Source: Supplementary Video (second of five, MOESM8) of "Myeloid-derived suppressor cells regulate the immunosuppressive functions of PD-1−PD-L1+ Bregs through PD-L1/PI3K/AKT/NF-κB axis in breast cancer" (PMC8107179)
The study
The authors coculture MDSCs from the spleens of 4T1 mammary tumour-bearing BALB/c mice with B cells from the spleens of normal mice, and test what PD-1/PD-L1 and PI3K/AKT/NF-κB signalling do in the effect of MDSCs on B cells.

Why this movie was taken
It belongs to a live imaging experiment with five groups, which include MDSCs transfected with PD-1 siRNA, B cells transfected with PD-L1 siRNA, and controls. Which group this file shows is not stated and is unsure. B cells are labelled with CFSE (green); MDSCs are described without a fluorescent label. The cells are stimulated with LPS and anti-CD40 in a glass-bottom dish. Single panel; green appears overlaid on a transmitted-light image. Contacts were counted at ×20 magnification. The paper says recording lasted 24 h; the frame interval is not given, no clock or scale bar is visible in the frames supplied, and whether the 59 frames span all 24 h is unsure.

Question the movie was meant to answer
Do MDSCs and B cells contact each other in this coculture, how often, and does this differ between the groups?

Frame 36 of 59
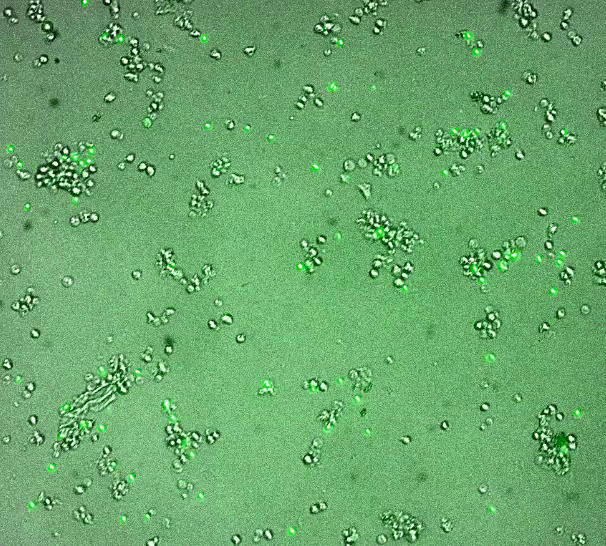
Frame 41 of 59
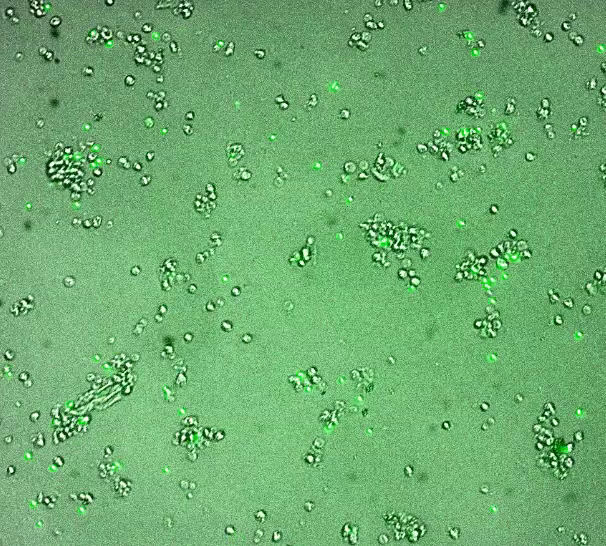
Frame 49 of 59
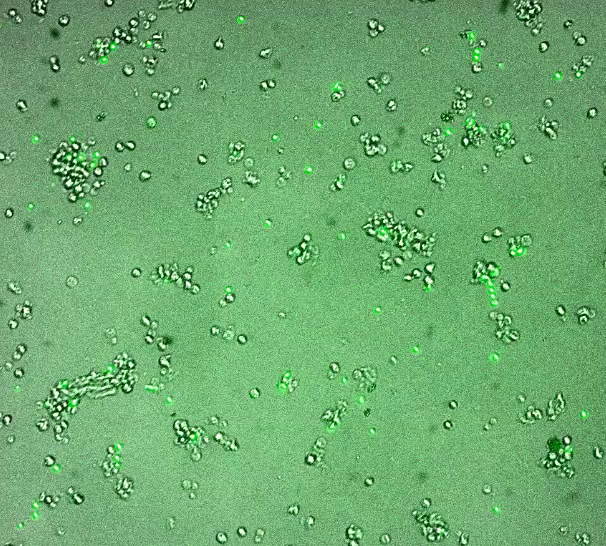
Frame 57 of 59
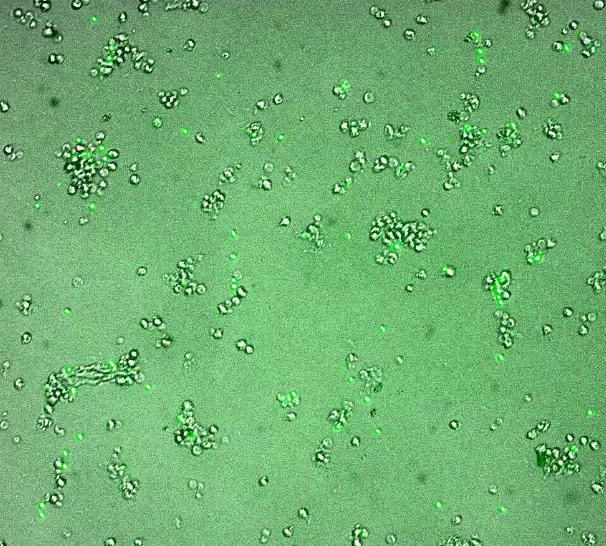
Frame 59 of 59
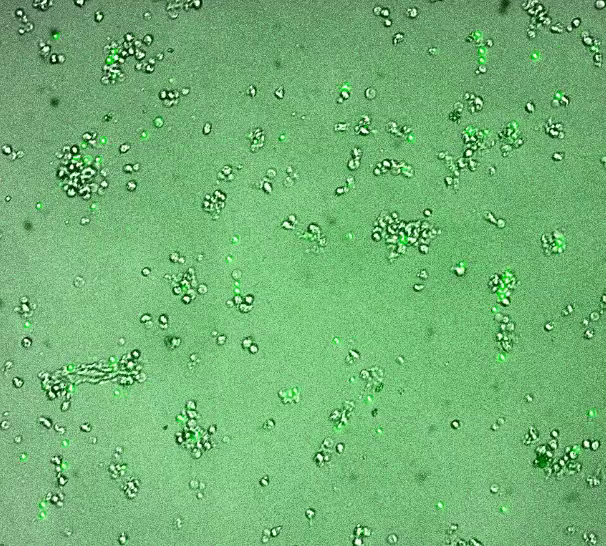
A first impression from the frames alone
B cells form a bead-like single file that survives the breakup of its host clump. Seen: B cells arriving with the drift stall beneath the clumps, draw into a closely spaced single file reaching towards an unlabelled clump below, and remain while the clumps above separate and the host loses unlabelled cells. The file later shortens and packs against the host. Established: stimulated mouse B cells can aggregate with each other, depending on the stimulus, but they usually form rounded clusters. Inference: a file held for many frames suggests end-to-end B-cell adhesion combined with flow alignment, or B cells strung on an unseen tether between the two unlabelled clumps.

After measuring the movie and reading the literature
A short, shape-shifting row of touching B cells
In one spot of one movie, four or five green B cells that drifted up against a clump stayed together, as a row in some frames and a bunch in others, which looks like ordinary loose clumping, although the cause was not tested.

No test here shows why these B cells stay together: adhesion was not blocked, no strand was stained, cells were not tracked singly, and the flow check rests on one passing cell.

What is seen is narrower than the first reader's account. CFSE-labelled cells drift in from the right in frames 37-40, halt below the host clump, and from about frame 43 form a connected group, usually 4-6 beads, with 25 of 31 successive spacings in frames 43-50 at about one cell diameter. By eye the neighbouring clump leaves by frame 44 and the host shrinks while the group stays, and it finally packs against the host. But it is seldom a single file. Two beads lie side by side in 10 of 17 frames, and only frames 47, 48 and 50 give a clean chain of four. Width does not separate the two shapes.

The best reading, about 65%, is a small loose aggregate of stimulated B cells caught between two unlabelled clumps. In the one other clear case in this movie, a B-cell row becomes a bunch. In six sampled frames before the file forms, B-B neighbour pairs number 27 against about 9 under label shuffling, significant in 4 of 6; over ten frames it is 6 of 10, and the frames are not independent. Joint delivery could produce this excess without adhesion.

Some measurements go the other way. Relative to a static cell, the tip holds its sideways position within 1.6 px in all 10 usable frames, which suits some anchoring, although it moves about 8 px vertically and flicks aside once in frame 46. The tip comes close to the lower clump in frames 51-56 (7-10 px in 6 of 6), which suits a bridge or tether, but no strand is visible. The axis changes lean in 58-59. The one free cell passing below crosses sideways while the row is steep, weakly against flow alignment.

Elsewhere, 0 of 4 other movies show a lasting file of four or more B cells; three show smaller or looser groups.

The paper counts MDSC-B contacts and does not discuss B-B contact; Fig. 3b shows strung cells without comment. Loose aggregation of LPS-stimulated mouse B cells is described in PMC5410582. What is left as new is the passing row shape of one or two groups in one movie. I rate it a minor instance of known behaviour.

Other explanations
1. Joint delivery or crowding without adhesion (9%). For: cells arrived together; rows occur by chance in dense MOESM9. Against: the object lasts about 15 frames beside changing clumps. No null run.
2. Anchored to the glass, cell by cell or through the end cells (10%). For: once frames with a faulty landmark (44-46, a passing cell merged with it) or a cut-off mask (43, 51, 58, 59) are dropped, the tip stays within -1.6 to +1.6 px in x of the static landmark in 10 of 10 frames, although both move about 7 px with the stage. Against: tip moves about 8 px in y in those frames, and about 7 px in x in frame 46 and back. My first figure of 15 px in y was inflated by those faulty frames. No stuck-pair baseline.
3. Unseen tether of DNA, membrane or debris (8%). For: tip to nearest unlabelled cell is 12-16 px in 43-50 (8 of 8 frames) and 7-10 px in 51-56 (6 of 6); by eye both files (2 of 2) point to a separate pale cell. Against: no thread visible and beads go side by side; in 57 the distance grows to 11.7 px. A thread would not be resolved.
4. Flow alignment (8%). For: drift delivered the cells and the axis did change lean in 58-59. Against: 1 of 1 free cell passing below, in 43-48, crosses sideways (two measured links of 13-18 px, the rest by eye) while the axis is steep. With one cell this is not a proper test, and the reader's refuter (turning with a flow change) could not be run.

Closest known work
Nearest opened: PMC5410582 (passages). Mouse B cells with anti-CD40 + IL-4 form large dense aggregates; LPS-stimulated B cells stay round and form only loose aggregates. Same: stimulated mouse B cells aggregate, loosely with LPS. Left as new: only that, beside unlabelled clumps in an MDSC coculture, one such group of 4-5 cells (and one earlier) passed through a row shape.
PMC8107179 (source, opened): same movie, MDSC-B contacts only.
PMC12657375 (passages opened): PMN-MDSCs can release extracellular traps, in COVID-19; makes a DNA tether conceivable, no B cells on strands in the passages read.
PMC6143661 (search result only): LFA-1/ICAM-1-dependent T-cell aggregation; a candidate mechanism, other cell.
PMC4490561 (search result only): beads-on-a-string of a dying monocyte, one cell; here the beads arrive as separate cells.
Eight searches returned no B-cell file of this sort.

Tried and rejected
Template tracking of landmarks failed (correlations mostly 0.4-0.6, jumps); replaced by green-blob tracking, whose landmark is itself faulty in frames 44-46. Pooled drift vectors are rejected: 7-16 links per window, mixing jitter, near-static cells and wrong links; their mean x changes from -3.9 and -3.2 to +2.3 px between windows. The first neighbour test (3-4 fold excess in several frames) picked up noise and spill; repeated with stricter rules, where the excess fell and some frames lost it. Object width does not distinguish row from bunch. The elongated-blob detector finds visible cases but also chance rows in MOESM9. A check failed on a missing module.

